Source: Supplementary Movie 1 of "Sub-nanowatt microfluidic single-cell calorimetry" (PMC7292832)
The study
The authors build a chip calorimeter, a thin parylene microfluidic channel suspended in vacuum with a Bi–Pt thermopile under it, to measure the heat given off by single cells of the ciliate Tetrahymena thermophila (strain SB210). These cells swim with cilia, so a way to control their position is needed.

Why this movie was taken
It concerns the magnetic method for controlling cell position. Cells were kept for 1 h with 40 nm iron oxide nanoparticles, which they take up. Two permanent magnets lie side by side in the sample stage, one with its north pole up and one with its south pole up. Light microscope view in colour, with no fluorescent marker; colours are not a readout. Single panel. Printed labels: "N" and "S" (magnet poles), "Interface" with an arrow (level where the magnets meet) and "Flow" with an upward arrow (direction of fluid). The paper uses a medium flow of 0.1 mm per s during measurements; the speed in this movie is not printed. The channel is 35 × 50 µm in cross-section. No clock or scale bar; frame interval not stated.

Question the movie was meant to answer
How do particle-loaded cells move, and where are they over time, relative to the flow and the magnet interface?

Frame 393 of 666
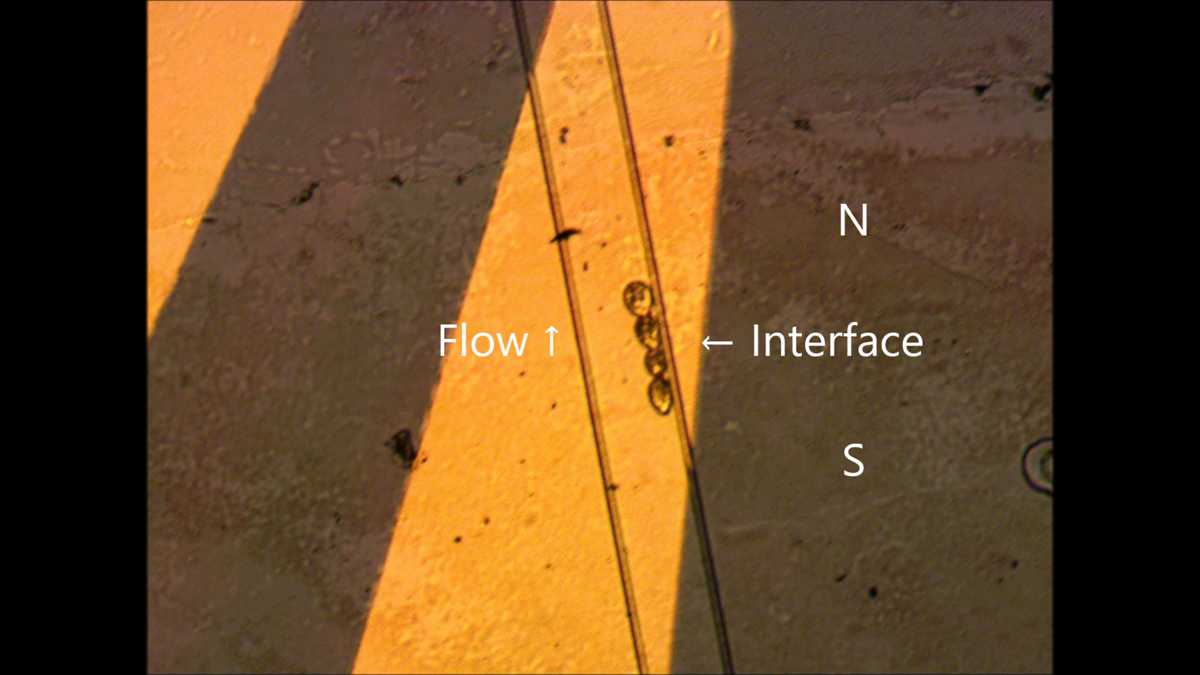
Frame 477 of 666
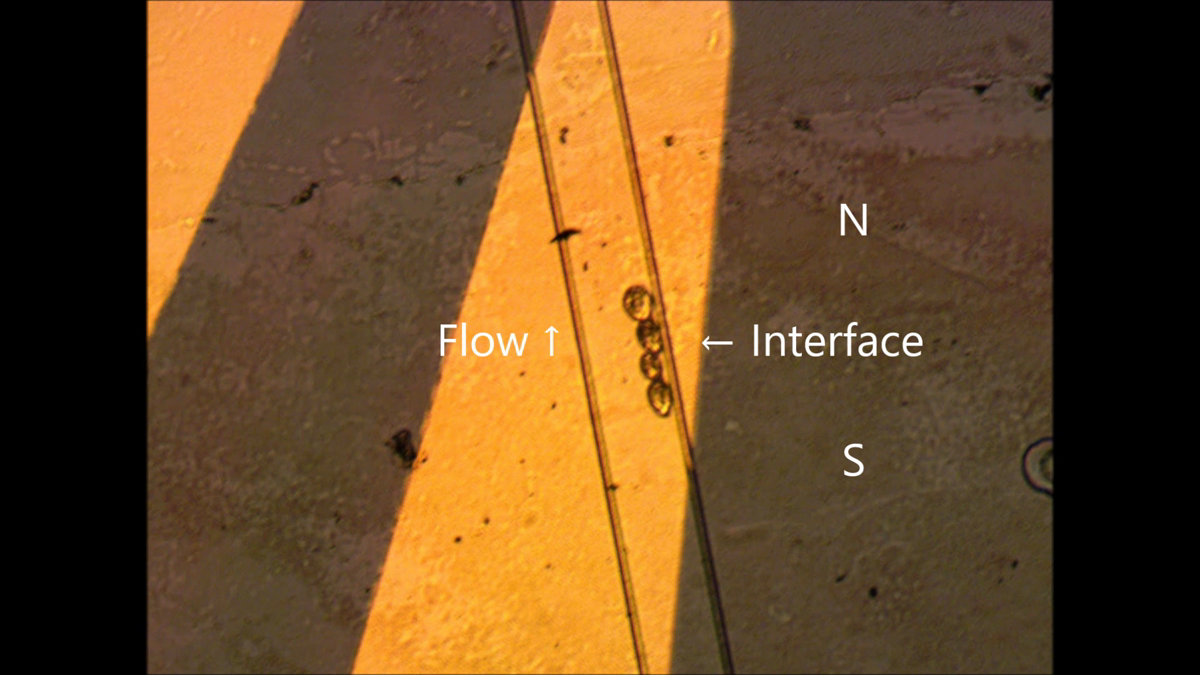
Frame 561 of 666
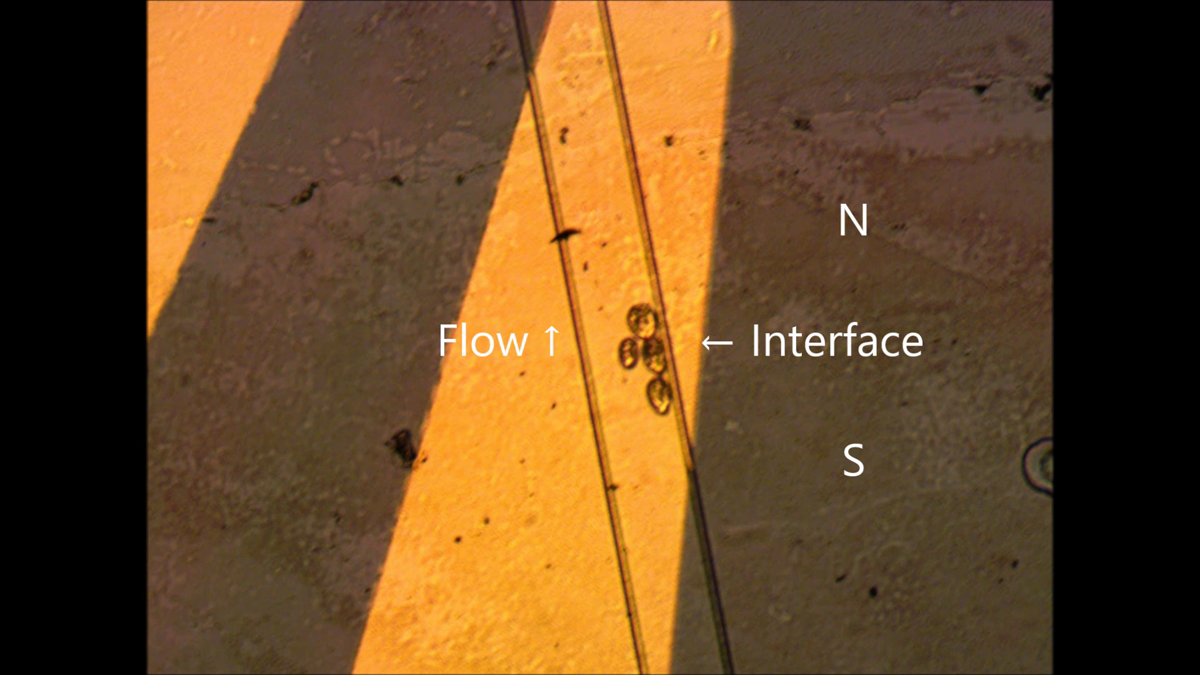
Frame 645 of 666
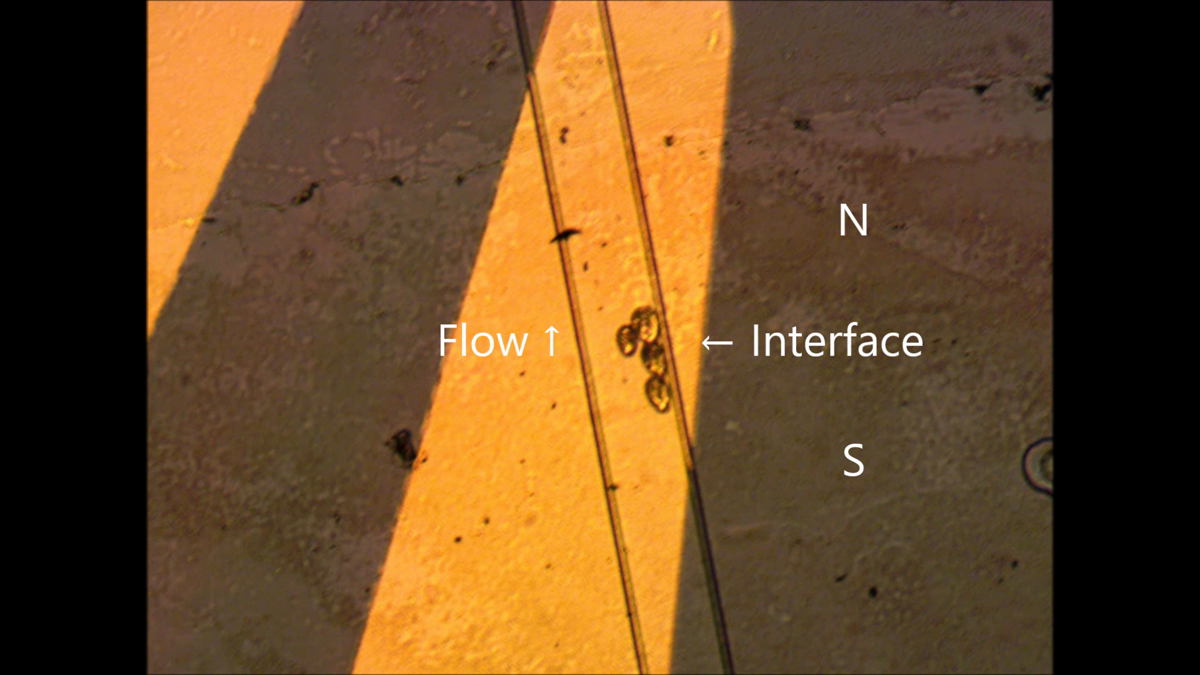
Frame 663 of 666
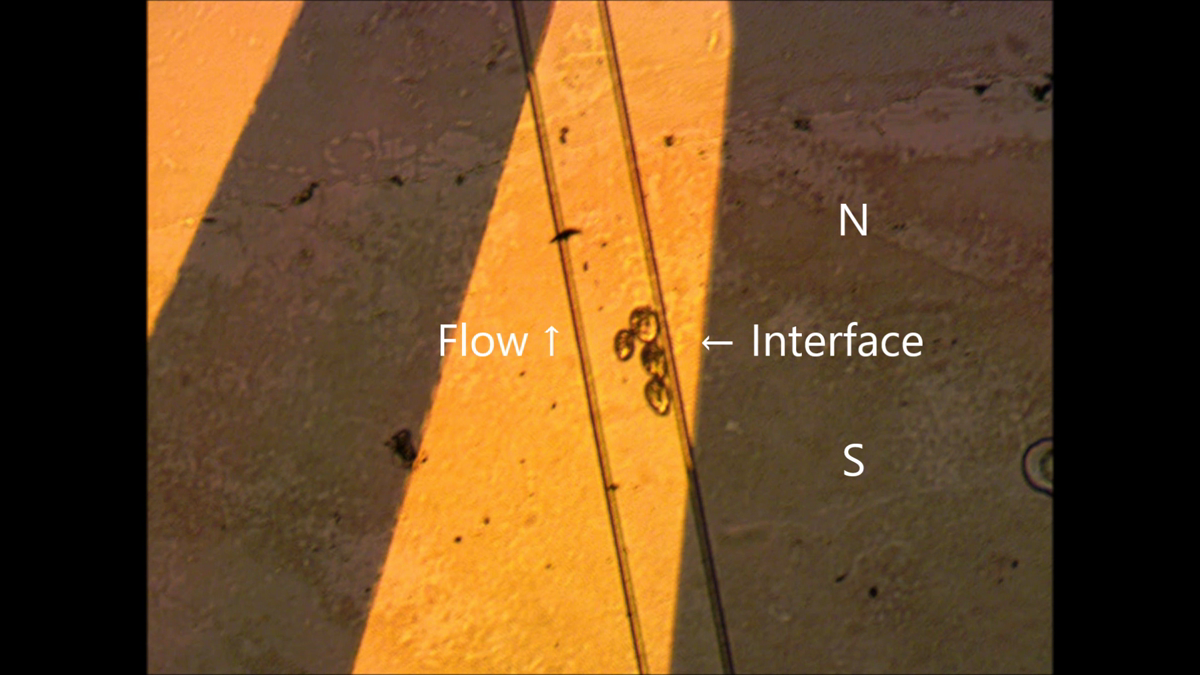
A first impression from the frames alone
One cell holds still where flow and the expected magnetic pull both point downstream. Seen: from about frame 341 the fourth cell keeps nearly the same place on the S side for some 300 frames, even when a gap opens ahead of it (511-530). Drag there points toward the N side, and so would a pull toward the interface, so the simple drag-versus-magnet balance cannot hold it. Inference: floor or wall friction under a downward magnetic force, adhesion (perhaps secreted mucus), steady upstream thrust, or a true magnetic centre lying upstream of the label. Near-wall upstream rheotaxis is reported for Tetrahymena, so active holding is possible. If adhesion or friction holds this cell, capture at the interface is not purely an in-plane magnetic trap.

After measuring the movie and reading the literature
Magnet-loaded cell stays parked short of magnet line
One of four iron-loaded swimming cells comes to rest upstream of the labelled magnet line and stays there while the other three shift around; rubbing or sticking at a surface, or a magnetic centre that is not where the label says, explain this about equally well.

The decisive tests, moving the magnets, mapping the field, stepping the flow and finding the cell's height, cannot be done from these files. What follows rests on 1 of 4 cells in one movie, with one contact-free interval.

Seen: the fourth iron-loaded Tetrahymena rests about 50 px, or 1.4 of its lengths, on the S side of the labelled interface and stays there to the end (means +50.8, +50.4 and +51.2 px in three windows; debris control SD under 0.1 px). From about frame 499 to 545 a visible gap lies ahead of it, and it moves only 2.4 px, where two earlier cells had passed at 1.0-1.4 px per frame. In most other frames a neighbour touches it, so only the gap tests free holding. The other three cells did not park there.

Cells 1-3 jostle together in frames 361-497 (r about 0.8), and cell 4 does not follow (r -0.13 to 0.16). That is not true throughout: it was coupled to cell 1 while approaching (r=0.90 in 183-297) and weakly again after frame 547 (r=0.47).

One tempting piece of evidence failed a test. Cell 4 had almost stopped far upstream in frames 197-211, as if stuck. But cells 1 and 2 slowed and restarted in the same frames, and a slow-down of cell 3 at 117-125 was also shared. A change in flow or video timing explains these better, although cell 3 kept moving in the first.

The cause is untested. Friction or sticking at a surface (about 40%) fits the hold through the gap and the loss of coupling after settling. A magnetic centre upstream of the label with a more strongly loaded cell (about 37%) fits cell 4's faster relaxation and the return of cells 1 and 3 upstream, though cell 2 went the other way. The label is an overlay that stayed fixed while the chip image moved. Active holding by the cell is possible but has no direct support (about 8%). The first reader's claim that drag and magnet alone cannot hold the cell depends on the label being right, so the interpretation is only partly supported.

The paper says cells are trapped at the interface and not moved by the flow, citing this movie; Fig. 3 draws this. Supplementary Fig. 7 models the heat signal for off-centre cells but plots no trapped positions. The other two movies cannot test the point. The nearest opened paper describes ciliates sliding at walls, without magnets or flow. What remains is a small caveat about how exactly one cell sat in the trap.

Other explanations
1. Magnetic centre upstream of the label, with cell 4 held more stiffly (more iron or less drag), about 37%. For: lone relaxation of cell 4 has a time constant of 17-22 frames against 45-51 for cells 1 and 2; late in the movie 2 of 3 other cells (1 and 3) drift back upstream toward cell 4; the label stayed fixed on screen while the chip image moved 40 px sideways and about 14 px vertically, so it is not a registered landmark; a stiffer trap predicts smaller jitter. Against: 1 of 3 (cell 2) moved downstream, after leaving the wall for mid-channel; the fitted resting place changes with the window (66, 61, 48), so the centre could not be estimated; the label shift is much smaller than 50 px; the late loss of correlation is not predicted.
2. Active upstream thrust or wall-station holding by the cell, about 8%. Untested: front end and cilia are not resolved. No upstream run is seen.
3. Support by neighbours alone, about 7%. For: contact most of the time. Against: the f499-545 gap. A thread or out-of-plane contact is not excluded.
4. Weak or fluctuating flow, about 8% alone. For: shared slow-downs. Against: a pull to the label should still move the cell, and cells 1-3 keep moving during the hold.
5. Tracking, drift or freeze artefact: excluded by the debris control and by the other cells moving in the same frames.

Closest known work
Nearest opened besides the source: PMC6284593 (passages): Paramecium and T. pyriformis slide on walls, cilia touching the wall stall, and a stopping state exists in the model. Same: ciliate behaviour at a wall. Differs: no magnet, no flow, no parked magnetic cell. Source PMC7292832 (passages): same movie and trapping claim; no off-centre hold. Abstract openings only, not opened: PMC3794946 (Tetrahymena entrapped at a water-air interface), PMC13081117 (surface chemistry alters magnetic bead mobility near a wall). Near-wall upstream swimming of Tetrahymena was searched for and the source's ref. 39 too; neither was returned, so they are untested leads. Left as new: only that 1 of 4 trapped cells rests off the labelled line.

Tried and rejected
In my first draft I used the near-stop of cell 4 at f197-211, and cell 3's slow-downs, as evidence for sticking. A check rejects this for f197-211 and f117-125: cells 1 and 2 slowed and sped up with them. Cell 3's slow spell at f71-85 overlaps the tail of the stage move and is not used. Phase-correlation drift failed on the early stage move and was replaced by block matching. The interface line at y=363 in the a check kymograph was wrong and was corrected to y=342. The gap measure is used only in f497-537. A single exponential for cell 4 is unstable. Micrometre scale is not used: a 90 px bore read as 50 µm would make cells about 20 µm long, shorter than in Fig. 3.

